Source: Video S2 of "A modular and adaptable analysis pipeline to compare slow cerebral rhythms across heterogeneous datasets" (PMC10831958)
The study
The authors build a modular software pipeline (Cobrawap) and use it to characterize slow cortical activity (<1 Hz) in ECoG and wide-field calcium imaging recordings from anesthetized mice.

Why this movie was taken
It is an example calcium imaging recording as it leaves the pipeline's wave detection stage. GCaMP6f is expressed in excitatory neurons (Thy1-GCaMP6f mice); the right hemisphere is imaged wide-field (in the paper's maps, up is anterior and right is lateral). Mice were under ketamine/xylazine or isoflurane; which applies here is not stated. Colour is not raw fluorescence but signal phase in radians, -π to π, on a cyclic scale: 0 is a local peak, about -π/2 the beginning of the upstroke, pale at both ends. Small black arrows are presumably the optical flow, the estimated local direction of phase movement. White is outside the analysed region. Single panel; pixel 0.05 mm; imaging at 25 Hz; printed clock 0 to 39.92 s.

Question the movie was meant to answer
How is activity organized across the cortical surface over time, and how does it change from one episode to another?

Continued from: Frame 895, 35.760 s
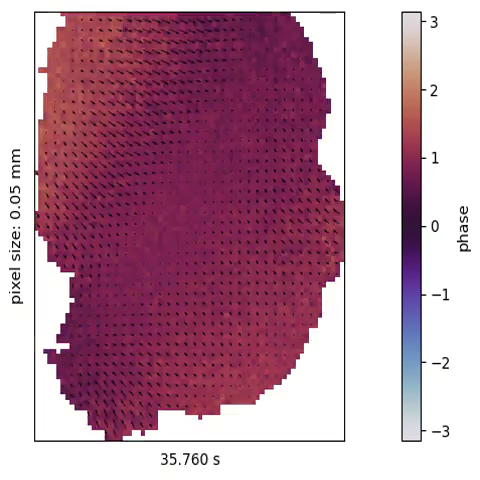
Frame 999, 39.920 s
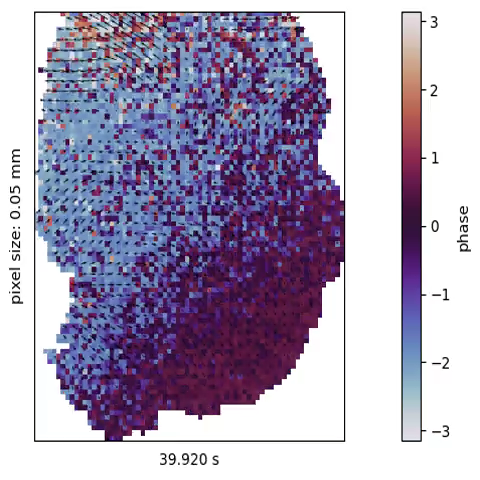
The cortex makes one anterior rise that fails, one posterior-led Up state, and one rise that only the front completes, and the recording closes with posterolateral cortex out of step. At 36.48 s posterior-central excitatory cells are among the last in the Down state (±3, against -2.7 medially), and they do lag in the next upstroke (about 37.0 s, anteromedial 36.7 s). Anteromedial cells reach about 0 to 0.3 near 37.0–37.1 s, then scatter and are back near -2.5 at 37.20 s. A second front meanwhile expands from posterior-central cortex inside a ring of marks, recruiting anteromedial cells last (37.38 s). They peak late (37.61 s) and decline late: about 1.4 against 2.6 at 37.84 s.

Near 38.2 s most of the hemisphere starts rising almost together, but posterolateral cells fall back to about -2.3 at 38.32 s. Anteromedial cells peak at 38.6 s; the back hovers near or below 0, and a posterior focus still reads about -0.8 at 39.20 s while most cortex declines.

That region is now near 0.3 to 0.5, perhaps a late local peak, while medial cortex is near -2. The speckle elsewhere resembles the first frame, and phase is equally unreliable at a recording's end. Across the movie, leadership shifts mainly between anteromedial and posterior cortex, with no fixed origin.

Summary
Under anesthesia, the right hemisphere behaves as a sheet of recurrently connected excitatory neurons that alternates between Down states and Up states. Recurrent and long-range excitation probably spreads each Up state; inhibition, potassium currents and synaptic fatigue are known to help end it. GCaMP6f shows this as a lagging calcium cycle. Central cortex passes 27 phase peaks in 40 s, 0.5 to 2.5 s apart (median about 1.5 s), but the shortest cycles probably ride on calcium that has not cleared, since GCaMP6f decays over about half a second [PMC7189682]. A posterior focus ignites the third wave (4.36–4.80 s), which ends in a shared Down state (5.36 s). From the fourth wave on, one pole often starts and then falls back. Several times anteromedial cortex completes a cycle that posterolateral cortex does not join, and an upstroke then returns from the posterolateral side (10.70–11.4, 16.80–17.5, 19.04–19.7, 22.05–22.9 s). One Up state starts posterolaterally at 29.29 s and is almost synchronous by 29.84 s. The recording closes with posterolateral cortex out of step (39.92 s), where phase is unreliable.

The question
The movie answers this partly. Activity is organized along one diagonal axis between anteromedial and posterolateral cortex. Of about two dozen upstroke fronts, about fourteen run from the posterolateral side forward and medially and nine the other way, mostly at 9–31 mm/s; 19.36 s shows this well, with posterolateral cells near -1.2 and anteromedial cells near -3. Episodes differ in direction (15.24 against 17.1 s; 21.9 against 22.6 s), extent (10.88 s front only, 31.92 s everywhere) and synchrony (29.84 s). One sequence, front activation followed by a return wave, nearly repeats at 16.80 and 19.04 s. Down states are often shared widely (3.76, 5.36 s). Because phase omits amplitude, the movie cannot separate weak Up states from renewed rises or phase slips. One 40 s recording with unstated anesthetic cannot show which routes are typical.

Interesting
1. Rises often fall back before peaking, in posterolateral cortex (6.00, 7.60, 12.80, 22.16, 38.32 s) and sometimes anteromedially (37.20 s), while the rest carries on. Local firing may not recruit enough excitation to persist. Confidence is good that phase reverses, low to moderate that firing fails. Unfiltered fluorescence with simultaneous multiunit recording at both poles would distinguish small real events from phase slip.

2. A diagonal lateral-to-posteromedial boundary recurs (2.08, 10.96, 15.04, 17.04, 19.20 s), and the two sides do not keep the same count: anteromedial cortex advances about 28 cycles against about 21 posterolaterally. It may separate two networks that sometimes fire alone. I am fairly sure it recurs, but not of its cause; signal quality or vessels could contribute. Atlas registration, more animals, and silencing or stimulating each side would test it.

3. Shutdown order is not fixed by the order of the rise. Posterolateral cells rise first and fall first (30.08 s), rise first and fall last (21.44, 23.52 s), or rise last and fall slightly early (24.80 s), and decline can be almost synchronous (30.40 s). Regional fatigue or a shared inhibitory signal might contribute. Confidence is moderate for the timing, low for mechanism. Multi-site electrophysiology, with interneurons suppressed during Up states, could test it.

